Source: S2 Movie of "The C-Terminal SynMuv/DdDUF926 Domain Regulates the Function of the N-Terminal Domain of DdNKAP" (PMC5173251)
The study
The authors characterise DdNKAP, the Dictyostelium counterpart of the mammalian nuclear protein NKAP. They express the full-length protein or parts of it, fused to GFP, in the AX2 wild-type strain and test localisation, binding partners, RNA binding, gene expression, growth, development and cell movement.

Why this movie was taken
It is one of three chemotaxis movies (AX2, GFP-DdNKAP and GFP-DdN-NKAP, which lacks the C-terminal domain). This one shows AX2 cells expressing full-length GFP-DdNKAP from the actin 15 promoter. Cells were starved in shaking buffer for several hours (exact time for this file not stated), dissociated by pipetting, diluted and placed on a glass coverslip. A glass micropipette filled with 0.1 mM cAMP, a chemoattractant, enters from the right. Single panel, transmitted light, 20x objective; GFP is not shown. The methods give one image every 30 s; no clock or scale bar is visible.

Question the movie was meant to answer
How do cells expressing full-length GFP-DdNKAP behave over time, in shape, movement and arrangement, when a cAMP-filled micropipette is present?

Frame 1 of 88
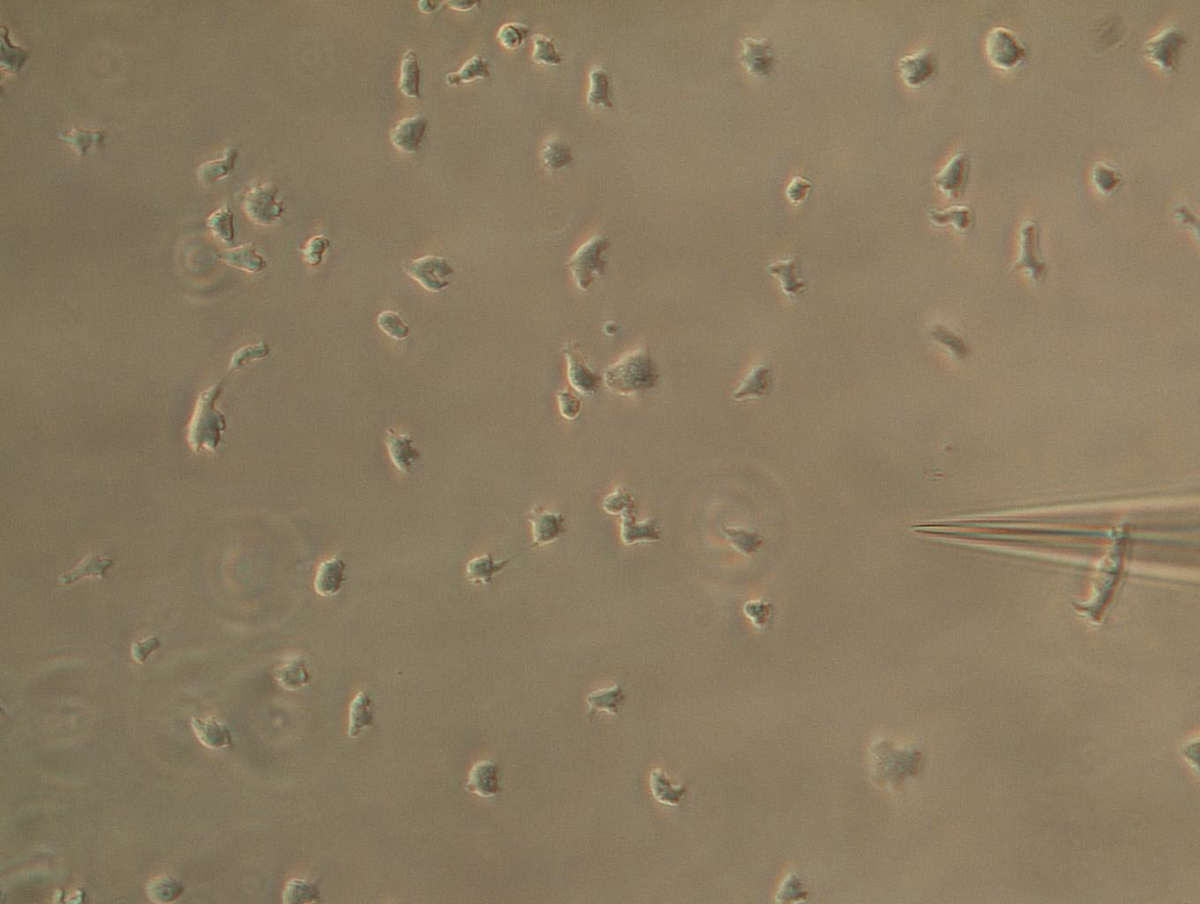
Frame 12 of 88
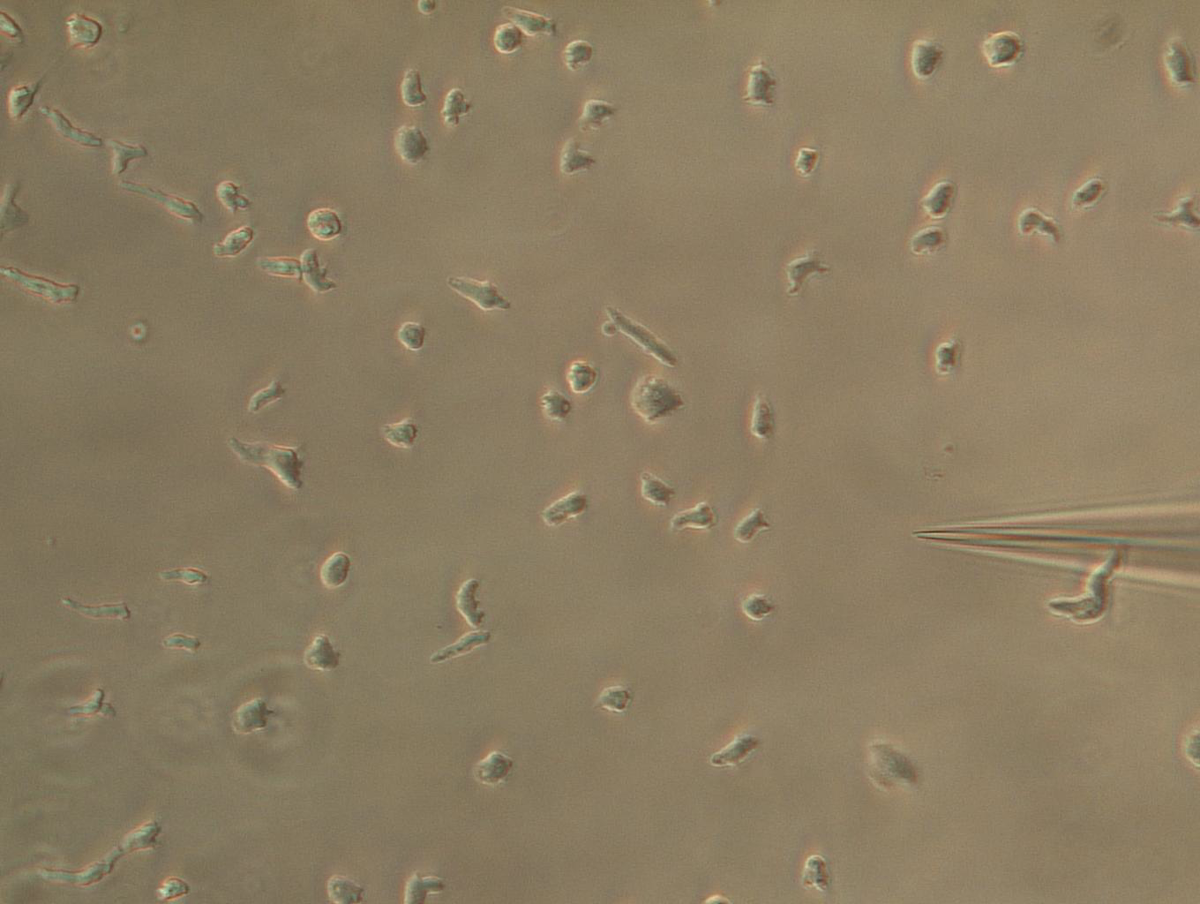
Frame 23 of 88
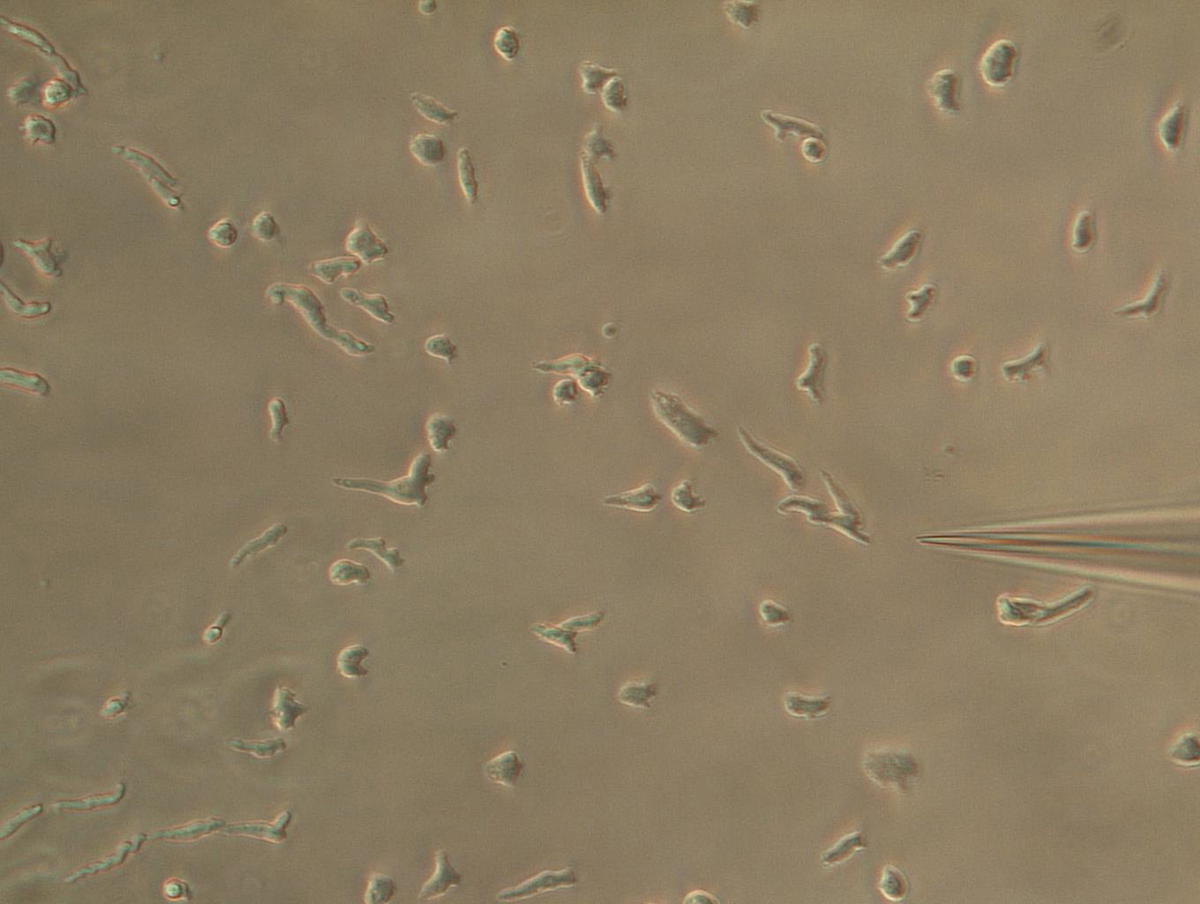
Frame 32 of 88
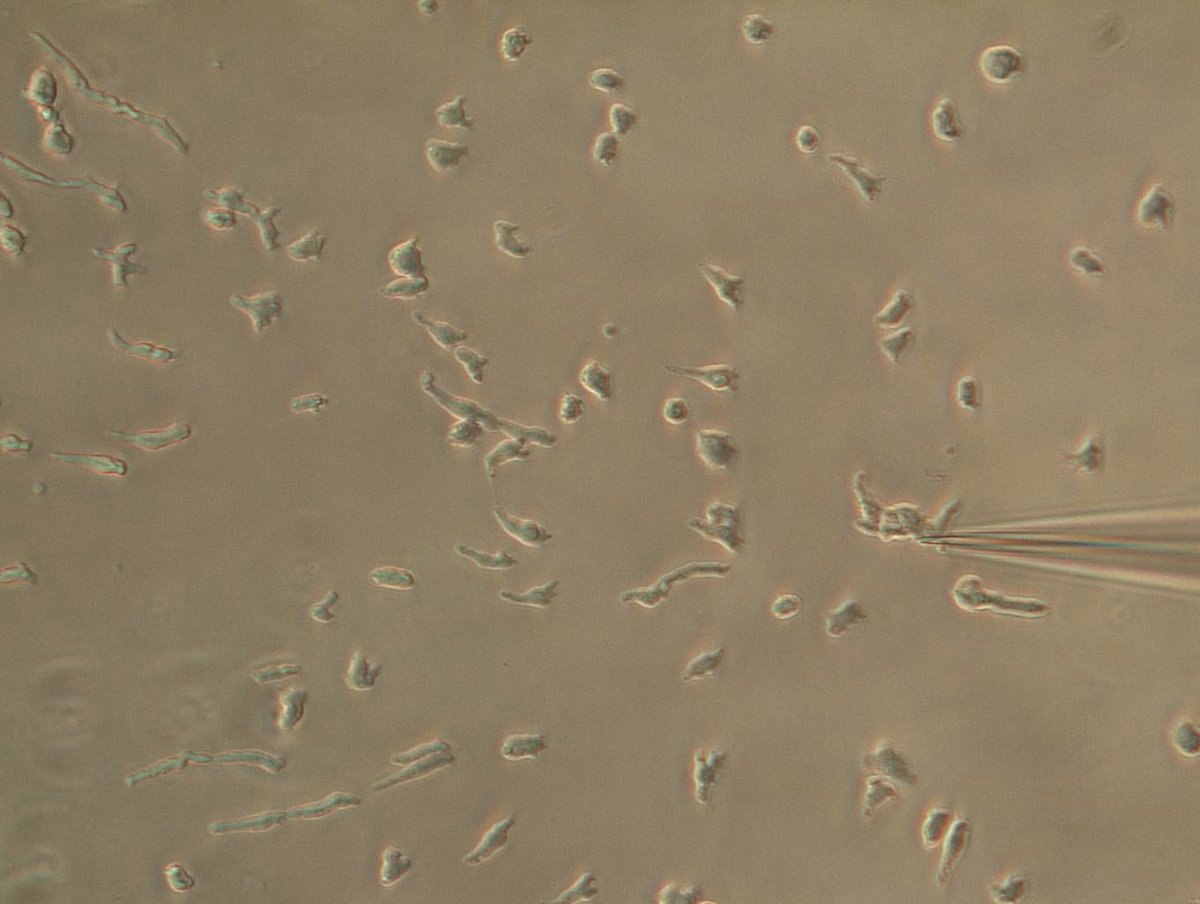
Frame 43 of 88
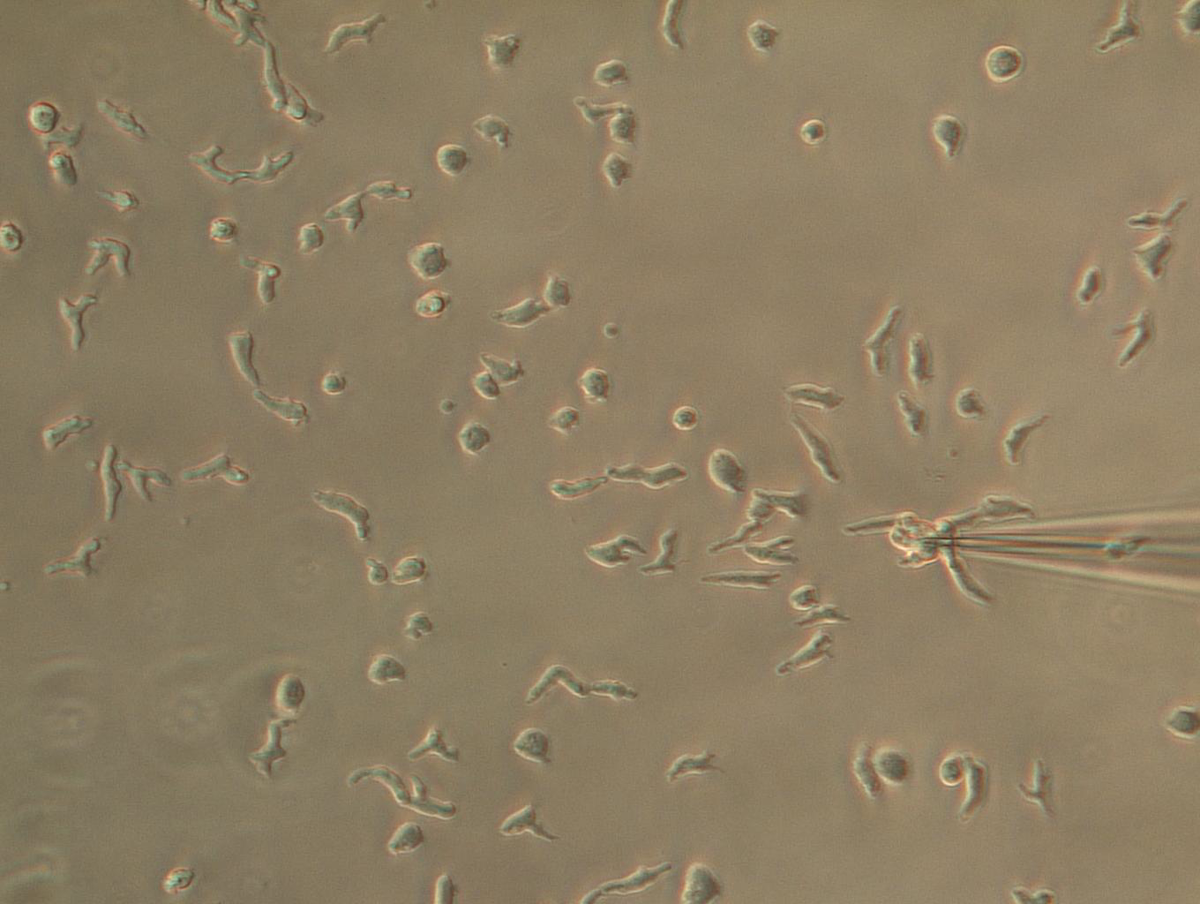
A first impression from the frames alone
The mid-field stream assembles around round cells that hardly move, and runs past them without carrying them along. Seen: two adjacent compact cells stay within about a cell diameter or so of the same place from frame 1 to frame 88, and a third round cell (the smaller split product) does so from about frame 32. Polarised cells bunch at these three cells (frames 50-67), the mid-field chain forms along them (frames 64-75), and at frames 80-88 the mature stream still passes beside them while they stay put. The notes treat round cells as mere non-responders. Inference: they may act as a fixed node, by adhesion, by blocking cells so that they queue, or by secreting cAMP without moving. Chance is a real alternative, because round cells are common.

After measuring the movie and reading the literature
Amoeba chain forms beside three stay-put round cells
In one movie of crawling slime-mould cells, one chain of cells formed beside three round cells that barely moved and then flowed on without them, but the other stay-put round cells checked closely in this and two sister movies gathered no lasting chain, so the round cells cannot be shown to guide it.

Starved Dictyostelium cells crawl to a cAMP pipette and, by established knowledge, relay the signal, so that they queue head to tail in streams. The first reader noticed that the mid-field stream grew around round cells that did not move, and asked whether these fix where it forms. The tests that would show cause, a cAMP reporter and labelled non-adhesive or non-signalling cells, cannot be run here.

The description holds for 3 of 3 named cells. Two adjacent compact cells, R1 and R2, and the small product of an early split, R3, track to the same places forwards and backwards. They stay within 18, 33 and 16 px of their median positions; a cell is about 25-30 px across. Dust shows almost no drift. Polarised cells gather at R1/R2 from frame 53, reach R3 by frame 65, and form a chain that joins the pipette aggregate at frame 84. The round cells are not carried along. One correction: R3 is dragged and springs back, and from frame 81 it stands apart from the stream.

The node idea is not supported as a rule. Chain junctions lie unusually close to all three trio cells but to 0 of 7 other persistent spots. Of six other stationary round cells viewed closely in three movies, none holds a stream; in S3 cells curl around one repeatedly, then leave it. Over all early-persistent spots, contact does not differ from random places at equal distance from the tip (p=0.18, 0.66 and 0.13).

Some results point the other way. The trio's stream contact far exceeds that of the same trio rotated about the tip (0.87 v 0.18; 1.4% as high), though it was picked post hoc and the effect weakens to 12% at the end. One cell visibly stalls on R1. A few unviewed automatic spots, four of them in S3, also have high contact. Early traffic did not predict where streams formed.

Bunching at frames 56-62 coincides with a field-wide fall in motility, resembling published arrest and clustering; but bunching at 63-66 falls on a motility peak, and no 6-minute period was found.

I favour streaming past non-responders with passing contact (about 60%). Snagging by the R1/R2 pair remains possible (about 27%). Neither cause is shown. In the passages and figures examined, including Fig 8, the paper does not discuss round cells or chain position. Settling this needs many movies with labelled non-motile cells.

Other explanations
(a) Local adhesion or blocking by the R1/R2 pair, about 27%. For: wrapping and stalling at f19-26 and f53-58; rotation test and junction test at the trio; wrapping of a round cell in S3. Four of 17 automatic S3 spots, (163,342), (337,797), (323,816) and (176,900), have contact 0.64, 0.60, 0.96 and 1.0 against ring means of 0.22-0.28, and in the main movie (30,100) has 0.60 v 0.16 and (507,41) 0.32 v 0.12; these were not viewed and may be clumps. Against: wrapped cells leave; 0 of 6 other round cells viewed closely in three movies hold a stream; S3 as a whole 0.49 v 0.40, p=0.13, AX2 0.17 v 0.19, p=0.66 (n=7, includes a spot at the tip).
(b) Stationary cAMP source, about 8%. Untestable here. For: cells bunch near the trio. Against: no lasting gathering at the 6 other round cells.
(c) Traffic corridor, one form of chance. R1-R3 lie at the 74th-98th percentile of early moving-cell traffic for their tip distance, but early traffic does not predict late occupancy across the field (rank correlation -0.06), and (225,230), at the 98th-99th percentile, has late contact of only 0.04. This came out against a corridor explanation.
(d) Different cells occupying the same spots, under 4%: tracks agree in both directions.
(e) Drift or splicing, under 1%: fixed dust, no frame-difference jumps.

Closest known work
Nearest opened: PMC3547869 (passages): starved Dictyostelium cells periodically enter an arrested state and form transient clusters. Same: transient bunching. Differs: no fixed cells as nodes, and a fixed period was not shown here. PMC3642071 (passages): relay-competent cells form streams and near-stationary swirling clumps, aca- cells do not; those clumps form from responding cells. PMC4184345 (passages): up to 15% of cells do not aggregate; these are motile, and their effect on streams does not appear in the passages read. PMC7081983 (passages): loners as a population-partitioning outcome. PMC7213982 (contact following) and PMC6408547 (centres from cell inhomogeneity): abstracts only. Left as new: one instance of a micropipette stream forming its junction beside a pair of stationary cells; I found no paper on this.

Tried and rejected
Turnover and occupancy in rings around persistent cells: turnover was mostly lower and occupancy mostly higher than at random places, which would favour dwelling, but the rings include neighbouring persistent cells and parts of large cells, so not used. Fraction of isolated cells with axis ratio over 2 as a wave readout: too noisy, and no clean synchrony. Phase-correlation drift in two patches: failed because moving cells dominate; replaced by dust tracking. First traffic percentile (96-99) counted the round cells themselves; redone with them masked. The junction skeleton gives 27-49 junctions per frame, many of them probably spurs, so only relative distances are used. The persistent-spot list is automatic: one is dust, some may be clusters.

